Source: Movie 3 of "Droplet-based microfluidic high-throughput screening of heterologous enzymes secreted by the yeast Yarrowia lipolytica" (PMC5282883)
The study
The authors engineer Y. lipolytica to express fungal hydrolytic enzymes, enclose single cells in 20-pl water-in-oil droplets, and build a microfluidic platform to culture, assay and sort them.

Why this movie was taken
It illustrates the loading part of the integrated screening device. Cells were encapsulated at a low average number per droplet (0.03–0.1 in the paper), incubated off-chip at 28 °C overnight (16 h in the main text), then reloaded into this PDMS chip under pressure. Two streams of fluorinated oil with surfactant are used to space the droplets. Greyscale microscopy, single panel, no fluorescent marker shown. The view changes: the last frame includes a side channel and black structures, probably the next part of the device, where substrate is picoinjected under an AC field (200–300 droplets/s in the methods). Strain, frame interval and scale are not stated.

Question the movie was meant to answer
How do the droplets move and become arranged as they enter the device, and what can be seen inside them?

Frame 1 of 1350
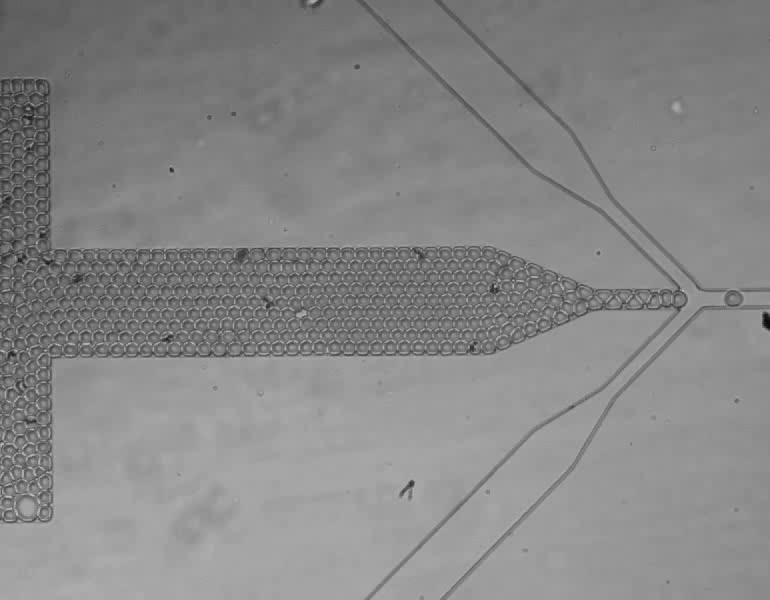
Each 20-pl droplet is a separate microculture. Surfactant at the oil-water interface resists fusion, so a yeast founder, its descendants and the enzyme they secrete stay together, and enzyme activity can later be traced to one clone. Cells were loaded at 0.03–0.1 per droplet, so Poisson statistics predict that most droplets are empty and nearly all occupied ones began with a single cell. After overnight growth, the droplets must pass one at a time to the substrate-addition step; the movie tests how loading achieves this.

Here the emulsion is already loaded. Most droplets look clear and presumably cell-free, while roughly fifteen among several hundred hold dark, irregular clumps, most likely colonies grown from single Y. lipolytica cells. That scarcity fits the loading density. Some clumps look elongated, perhaps from budding chains or the filaments this dimorphic yeast can form, but individual cells are not resolved.

The similarly sized droplets pack hexagonally, with thin oil films between them, then rearrange through the taper into a zigzag and finally single file. One droplet sits alone beyond the junction, where oil from the two side channels separates it from the next. A much larger droplet in the inlet chamber has probably formed by coalescence, which would mix cultures if the merged droplets were occupied.

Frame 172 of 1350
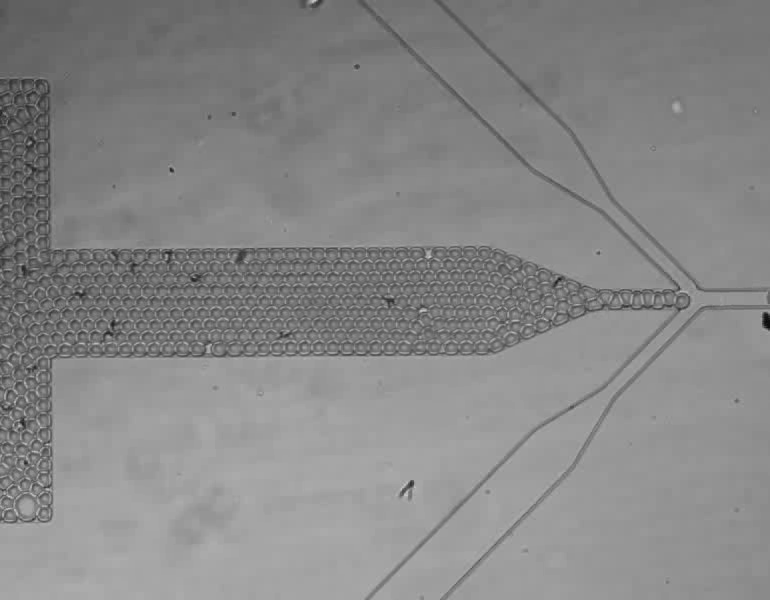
The loaded emulsion advances almost as a solid plug, so each microculture keeps its neighbours until the channel narrows. Colony-bearing droplets in different rows, along with a bright gap that is probably an oil-filled vacancy, all move forward by about the same distance, eight or nine droplet widths. At the taper the hexagonal order breaks down and droplets slide past one another. Two occupied droplets speed up through the taper, enter the neck one after the other and leave, as expected when the same flow passes a smaller cross-section; a third, from the upper wall row, is now in the taper. Occupied droplets from the inlet chamber replace those that exit.

Some clumps change outline as they travel, probably because the colony turns inside its droplet; growth is unlikely over so short a transit. No droplet is seen to fuse, supporting effective surfactant protection. The oversized droplet stays in its chamber corner, probably in near-stagnant flow.

A dark clump at the main channel's upper wall never moves while droplets pass it, so it is stuck material rather than an encapsulated colony. It could be yeast, since Y. lipolytica adheres to hydrophobic surfaces and tends to aggregate on channel walls (PMC11197222).

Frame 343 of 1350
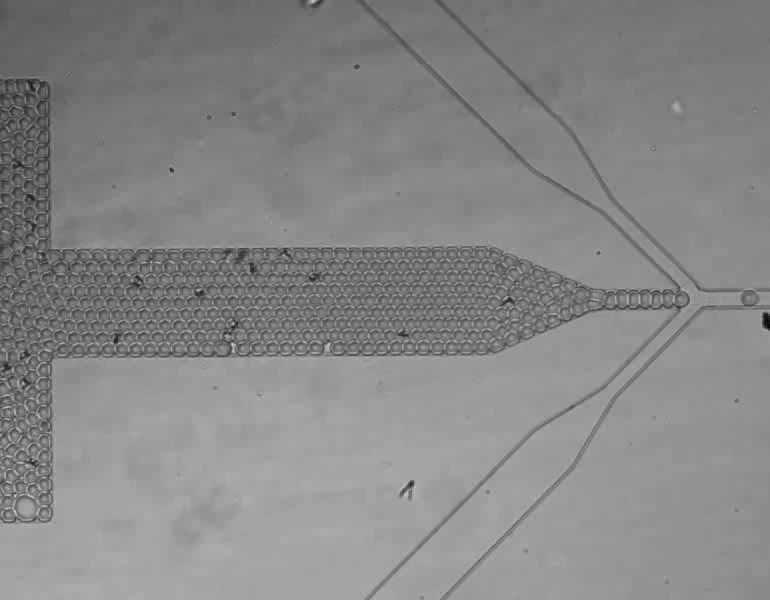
Yeast microcultures continue to feed steadily toward the single-file neck, with no sign of clogging. Colonies in different rows all advance about nine droplet widths, as in the previous interval, and keep their relative positions. Two neighbouring occupied droplets even travel together, and their dark clumps remain apart, so compression in the packed array has not visibly mixed their cultures.

Both inlet arms supply the channel: one colony-bearing droplet comes up from the lower arm, rounds the corner and joins a row. A new oil-filled gap opens along the lower wall right beside the neighbouring pair, probably because local packing is imperfect. Packing defects heal in two places. The oil gap in the middle of the array closes well before the taper, when the droplets next to it shift locally into the space, so the plug is not perfectly rigid. The gap along the upper wall survives until the taper and disappears there.

The occupied droplet in the taper exits through the neck. At the junction, droplets look oval, then rounder farther downstream, consistent with spacing oil stretching them briefly before interfacial tension restores their shape. No fusion is seen, and the oversized droplet remains in its corner.

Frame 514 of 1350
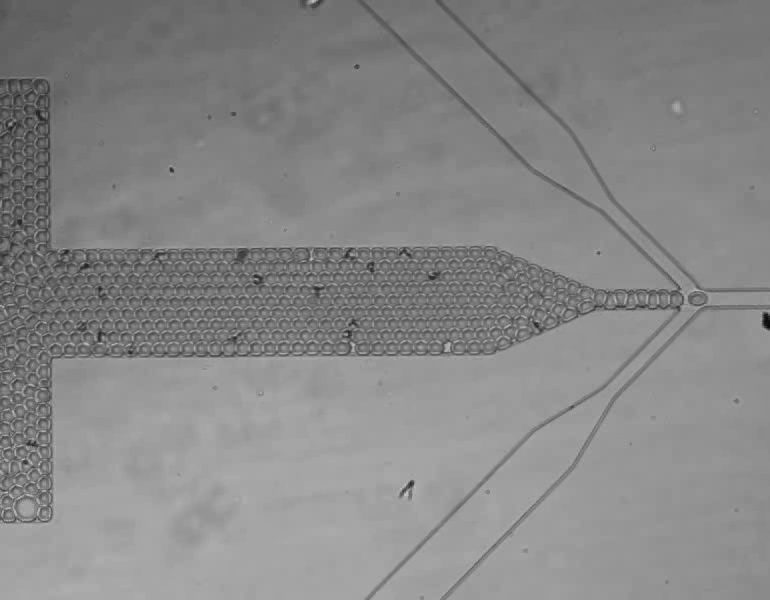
Two streams of microcultures merge into one ordered array, and the turn into the main channel is where neighbours separate. Three colony-bearing droplets that lay almost together in the lower arm round the corner and end up strung out over several droplet widths, with the one nearest the wall leading. Uneven speeds around the bend probably force droplets to slip past one another. Other colonies enter from the upper arm, confirming that both arms feed the channel.

Once in the channel, droplets again advance together, by about nine droplet widths as before, consistent with steady pressure-driven flow. The earlier colony pair remains adjacent but distinct. Slightly oversized droplets sit beside some oil gaps, including a new one along the upper wall, so size mismatch probably contributes to the packing defects.

The colony previously in the taper has left and another has taken its place, while spacing oil still detaches droplets singly at the junction. No fusion is visible.

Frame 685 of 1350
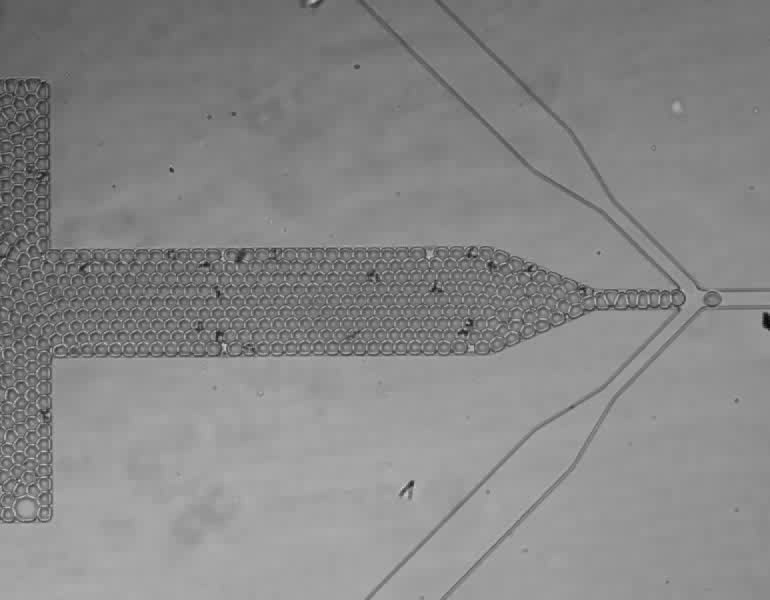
The packed array now carries its cultures down the main channel with its order locked in. The three colonies that separated at the lower bend keep their new spacing, and the earlier pair stays adjacent but distinct, all advancing about nine droplet widths. Slippage is therefore mostly confined to the bend and the taper. The leading colony travels noticeably farther than the others as it accelerates to the neck entrance, while a wall gap ahead of the pair is lost where the rows rearrange.

One colony in a lower row appears in turn slanted, upright, compact and then as a faint streak. Such rapid changes fit a clump tumbling through focus rather than growth, strengthening the earlier reading.

The colony that was in the taper has exited, and a droplet with dark contents appears alone in the outlet, as expected if its culture stayed enclosed. Several more occupied droplets now gather in and near the taper, probably a chance cluster. No fusion is visible.

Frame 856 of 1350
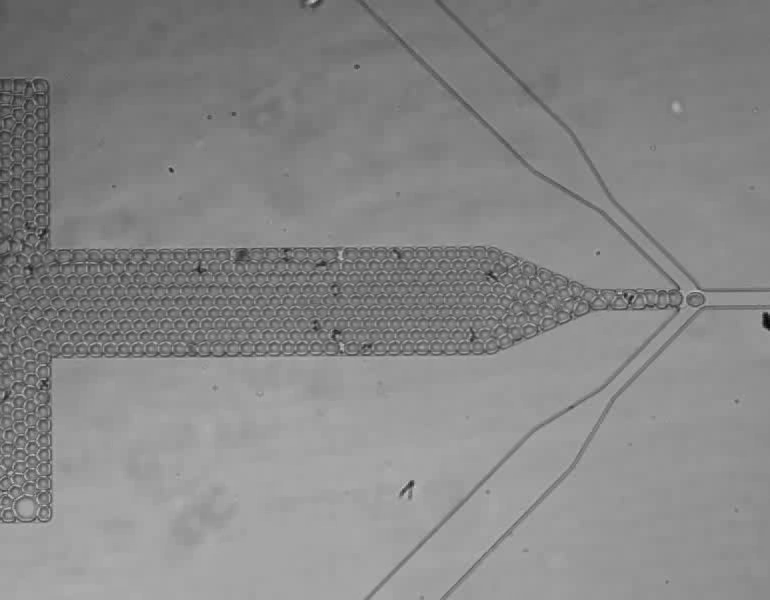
The single-file exit has now cleared the cluster of yeast cultures that had gathered at the taper. They leave through the neck over the interval, and only one occupied droplet is in the neck now, while another is just reaching the taper. This fits the earlier reading of a chance cluster rather than colonies obstructing flow.

The neighbouring pair that travelled the length of the channel together is split here. In the taper its droplets slip apart; one appears to enter the neck beside a colony from the upper side, and its partner follows a few droplets later. Long-standing neighbours therefore leave as separate members of the train. Upstream, the three spread-out colonies again advance about nine droplet widths with their spacing intact. Occupied droplets against the inlet chamber wall move only two to four widths, probably because flow is weak near the chamber ends and quickens as droplets converge on the main channel.

The colony last seen as a faint streak becomes a darker, upright mark, further support for tumbling. Along the upper wall, an occupied droplet and an oil gap slip past the stuck clump without being held up. Both gaps nearest the taper vanish as rows rearrange there. No fusion is visible.

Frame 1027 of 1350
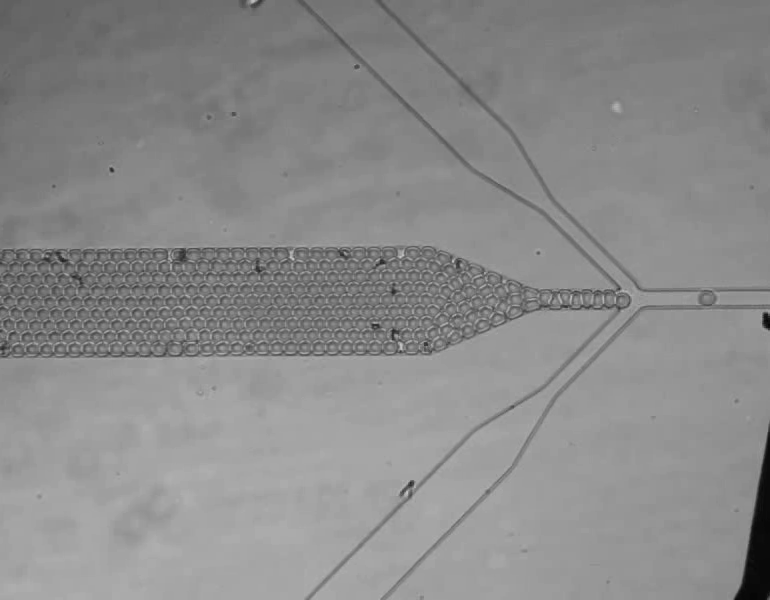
The taper is turning side-by-side yeast cultures into a sequence. Two colony-bearing droplets enter it on opposite sides, but the upper one reaches the neck first and the lower one follows; both then leave. The neck filling alternates between staggered, wedge-shaped droplets and a flattened single file, probably depending on whether droplets squeeze in together or in turn. They round up again beyond the junction, so the deformation is elastic and no droplet visibly breaks or fuses.

The view is now panning downstream. Measured against the channel walls, the three colonies that separated at the lower bend again advance about nine droplet widths, and their leader is now at the taper's lower corner, so flow is unchanged. The dark clump at the upper wall moves only with the channel, confirming that it is stuck. Oil gaps now lie on both sides of it, so it may disturb packing locally.

New colonies enter from both arms, while another reaches the taper's upper edge. The black edge coming into view may be an electrode for picoinjection.

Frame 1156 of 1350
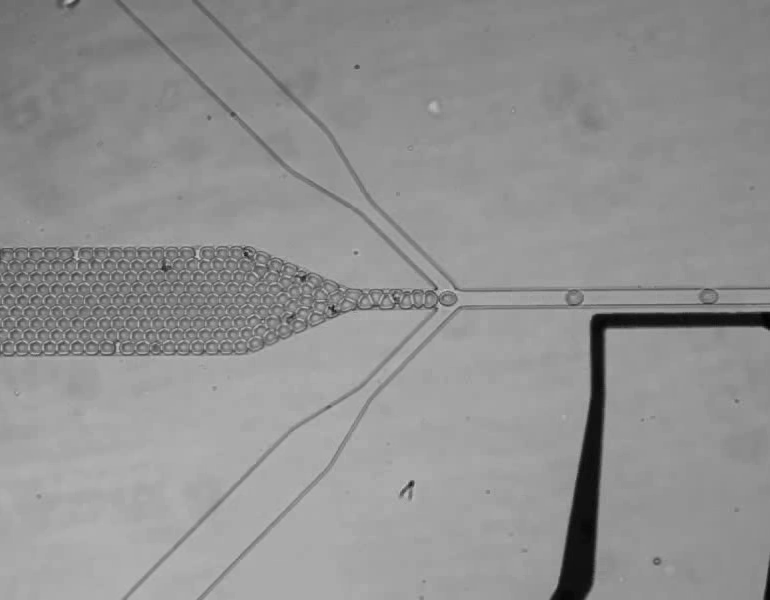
The oil junction now turns the crowded emulsion into a train of isolated yeast microcultures. Outlet droplets sit roughly seven to eight diameters apart at fairly even intervals. Such spacing probably lets each droplet be dosed with substrate separately, without touching its neighbours.

The panning view reveals the black structure's arm running alongside the outlet, supporting its reading as a picoinjection electrode. In other picoinjectors, a brief electric signal disrupts the droplet interface so that reagent can flow in (PMC11221878). No injection or enlargement is visible here.

Measured against the walls, colonies in the array advance about seven droplet widths in this shorter interval, so flow remains steady. The colony at the taper's upper edge passes through the neck and leaves. The leading colony from the lower wall follows and appears in the outlet as dark contents in one intact, round droplet between empty-looking neighbours, so squeezing through the neck has not broken its droplet. Several others then converge from both sides: one is already in the neck, while two lower-side neighbours have probably been drawn apart by faster flow nearer the neck. The two foremost oil gaps disappear at the taper. No fusion is visible.

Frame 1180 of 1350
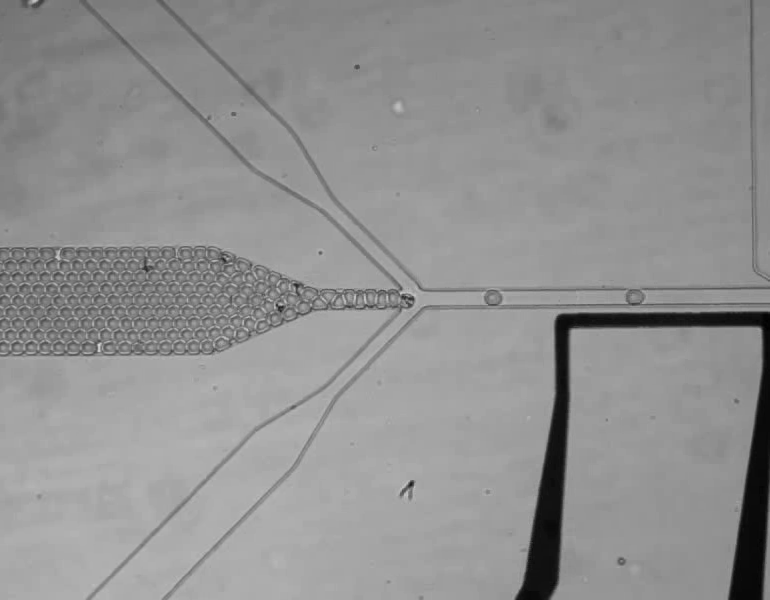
The loading junction now delivers another yeast culture into the spaced train. The colony already in the neck leaves through the junction and appears in the outlet as dark contents inside one intact, round droplet, between neighbours that look empty. Its cells therefore stayed enclosed through squeezing and release, keeping them with whatever enzyme they secreted.

Of the two lower-side colonies, the leading one enters the neck and reaches the junction, widening its lead. The other is now nearly level with a colony from the upper side, so their exit order is still open. Over the same interval the packed array advances only a little more than one droplet width relative to the walls, with its oil gaps intact. The outlet is much faster, because droplets there move in a narrow channel with added oil.

The panning view reveals a side channel joining from the far side of the outlet, near the downstream corner of the looped black structure; it probably leads to the substrate injector. No injection or fusion is visible.

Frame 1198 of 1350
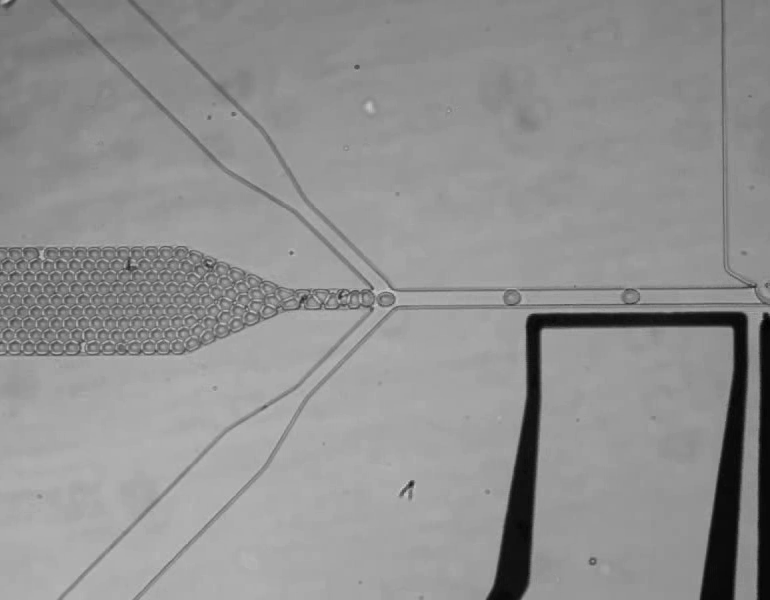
The junction carries one yeast culture on toward substrate addition and sets the order of the next two. The released colony stays inside a round droplet as it runs along the outlet and leaves view near the injector. It covers about eleven droplet diameters while the packed array barely moves, which fits fast flow in the narrow, oil-fed channel.

Behind it, the upper-side colony enters the neck ahead of the lower-side one. Both are now in the neck, separated by a few clear, wedge-shaped droplets, so the taper has turned near-neighbours into a sequence without visible fusion. Array colonies advance just under one droplet width. Outlet spacing shortens slightly, so release at the junction is not perfectly even.

The side channel narrows to a nozzle just past the loop, near the gap before a second black structure. This suggests paired electrodes beside the injection point, across the channel from the nozzle. A curved outline at the nozzle could be substrate bulging out or a passing droplet, so injection is not established.

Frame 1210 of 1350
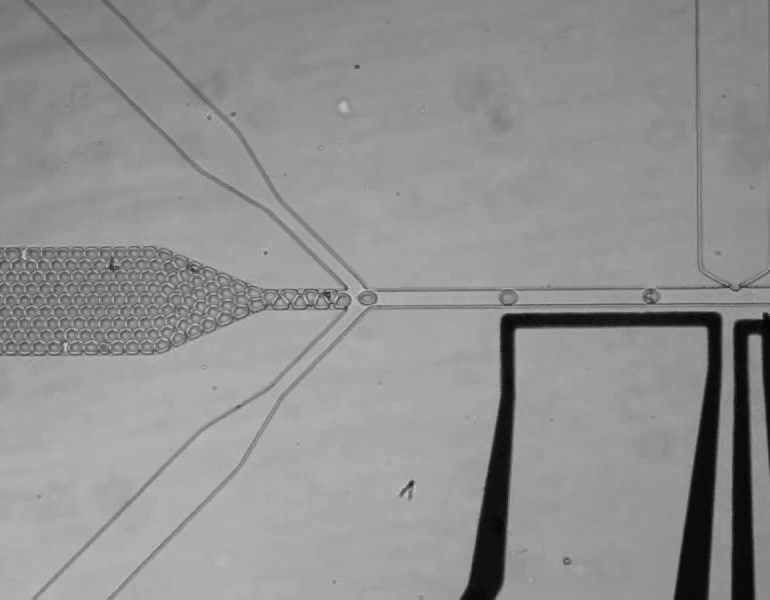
The train now brings a second yeast culture to the substrate injector, which appears to be working. The upper-side colony leaves the neck first, runs along the outlet as dark, mottled contents in an intact round droplet, and is now just upstream of the nozzle. Its lower-side neighbour follows near the neck's end, so the order set in the taper is kept. The packed array advances only about half a droplet width.

At the nozzle, a small rounded meniscus, presumably substrate held back by interfacial tension, swells as a clear droplet approaches. As the next droplet arrives, an outline joins the nozzle and stretches downstream; afterward only a small bulge remains. This cycle suggests the AC field opens the droplet interface to admit substrate, so injection is now probable, although droplet enlargement is not visible.

Outlet spacing lengthens again while the neck stays staggered, so packing in the neck does not simply set the spacing.

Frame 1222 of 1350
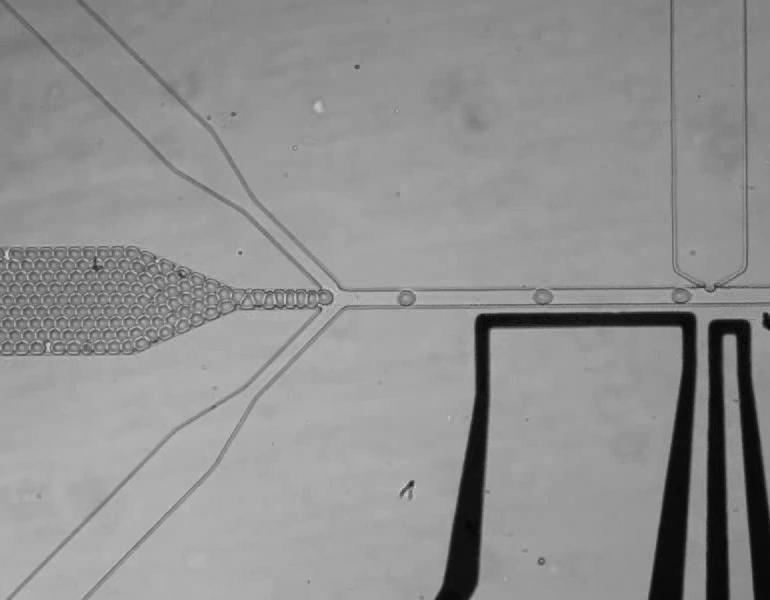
The injector is probably adding substrate to passing microcultures by brief fusion at the nozzle. A clear droplet becomes continuous with the substrate and looks larger than those upstream. The next one is then drawn downstream as a teardrop, its tail still attached, sitting where the train should place the droplet just ahead of the lower-side colony. Between these events the nozzle holds only a small rounded meniscus, as expected if the tail pinches off and substrate is held back until another droplet arrives. This strengthens the injection reading and gives a first hint of enlargement, though no released droplet can be measured downstream.

Both yeast cultures leave view: the upper-side colony first, then its lower-side neighbour, which exits the neck, travels intact as dark contents and passes the nozzle region. Neither is caught during dosing, so injection into an occupied droplet is inferred. The packed array advances little more than half a droplet width.

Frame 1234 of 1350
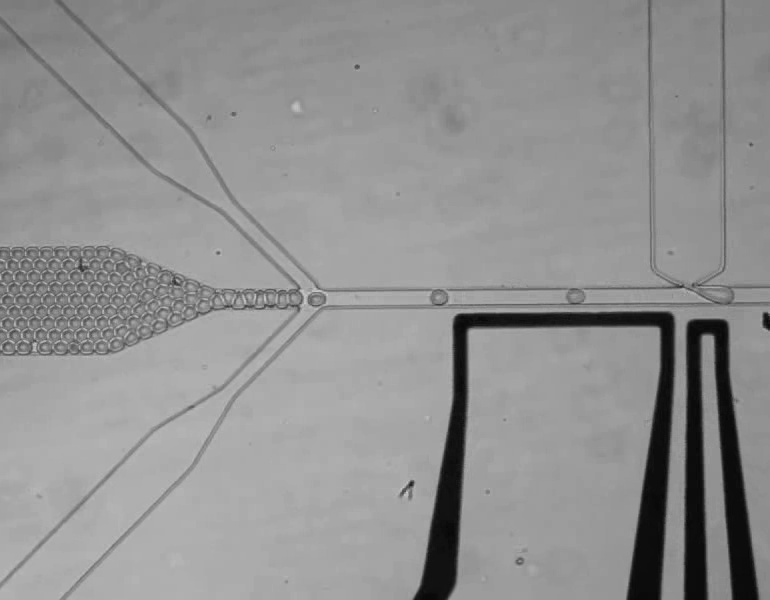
The injector doses droplet after droplet in a repeating cycle, which makes substrate addition nearly certain. Clear droplets are caught approaching a small held-back meniscus, fused with it through an open neck, and twice drawn downstream as a teardrop with its tail still attached. Between the teardrops, a tail-free droplet is already past the second electrode while the meniscus is small again, as expected after pinch-off. It is cut off at the edge of view, so the added volume still cannot be measured.

The packed array advances a little over half a droplet width across nine rows, enough to release about five droplets. These are therefore probably different droplets caught at different phases, not one followed throughout. Their fusion only at the nozzle fits local field-driven opening of the surfactant-coated interface, since upstream droplets stay separate and evenly spaced.

No yeast culture is seen being dosed. The next one, at the taper's upper edge, advances about one width toward the neck, faster than the array behind it.

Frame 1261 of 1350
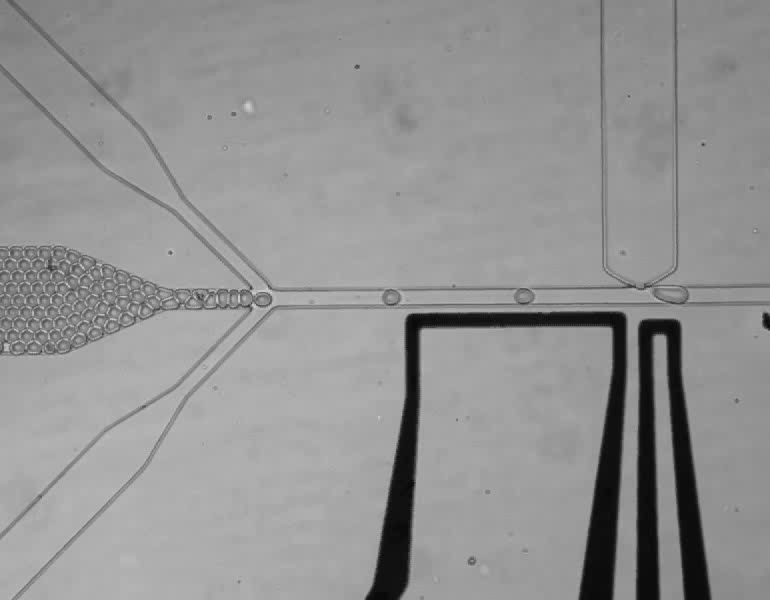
Each dosed droplet now leaves the injector visibly enlarged, the evidence of substrate uptake that was missing until now. Clear droplets released past the nozzle are tail-free, nearly fill the channel and cover roughly twice the outline area of those upstream. The added volume may therefore be comparable to the original droplet, although depth cannot be seen. The most recently released droplet still tapers toward the nozzle, while one farther along is blunter, as expected when interfacial tension rounds off the end after pinch-off. Upstream droplets stay small and separate, so fusion remains confined to the nozzle.

For an occupied droplet, such dosing would dilute the culture and start the reaction between substrate and secreted enzyme; waiting until after overnight growth separates enzyme production from the assay. The yeast culture at the taper's upper edge has reached the middle of the neck, several droplets from release, while the packed array advances about one droplet width. No occupied droplet has yet been seen being dosed.

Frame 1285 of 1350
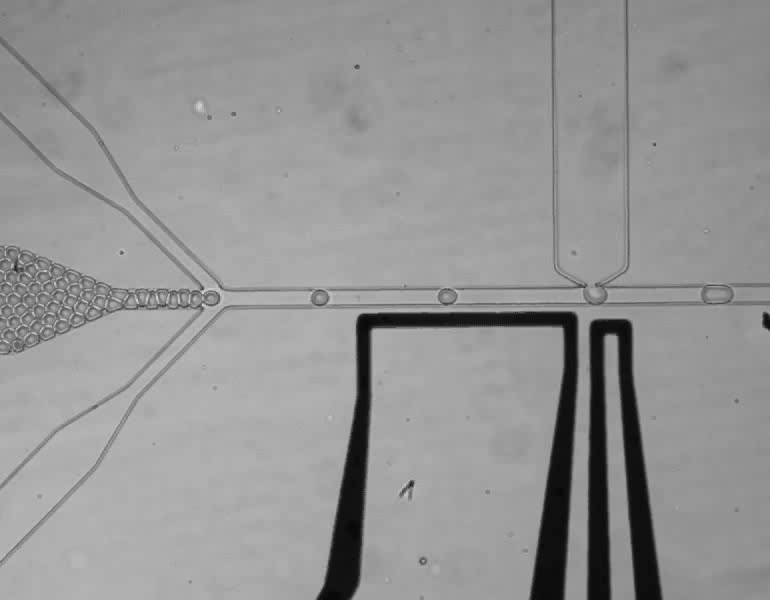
The injector is now caught dosing a yeast culture. That colony, last seen in the middle of the neck, reaches the junction, detaches and runs alongside the first electrode as dark contents in one intact round droplet. It next appears at the nozzle with its droplet joined to the substrate through an open neck and leaning downstream, the dark clump lying along the droplet's outer side. The cells are still clumped and none is seen in the nozzle, as expected if pressure drives substrate inward. This is the step that brings substrate to the enzyme the clone has secreted. Afterward the nozzle holds only a small meniscus, while an enlarged plug at the culture's expected place in the train is leaving view, too nearly gone to show its contents.

A clear droplet now hangs from the nozzle, rounded and wider than those upstream, so it has probably just fused and is filling before flow draws it downstream.

The droplets released downstream settle into blunt, symmetrical plugs, about twice the outline area of undosed ones. Their similar size suggests fairly uniform dosing, which matters because differences in substrate volume would blur comparison of enzyme activity between clones. The packed array advances about one droplet width, and no fusion is seen away from the nozzle.

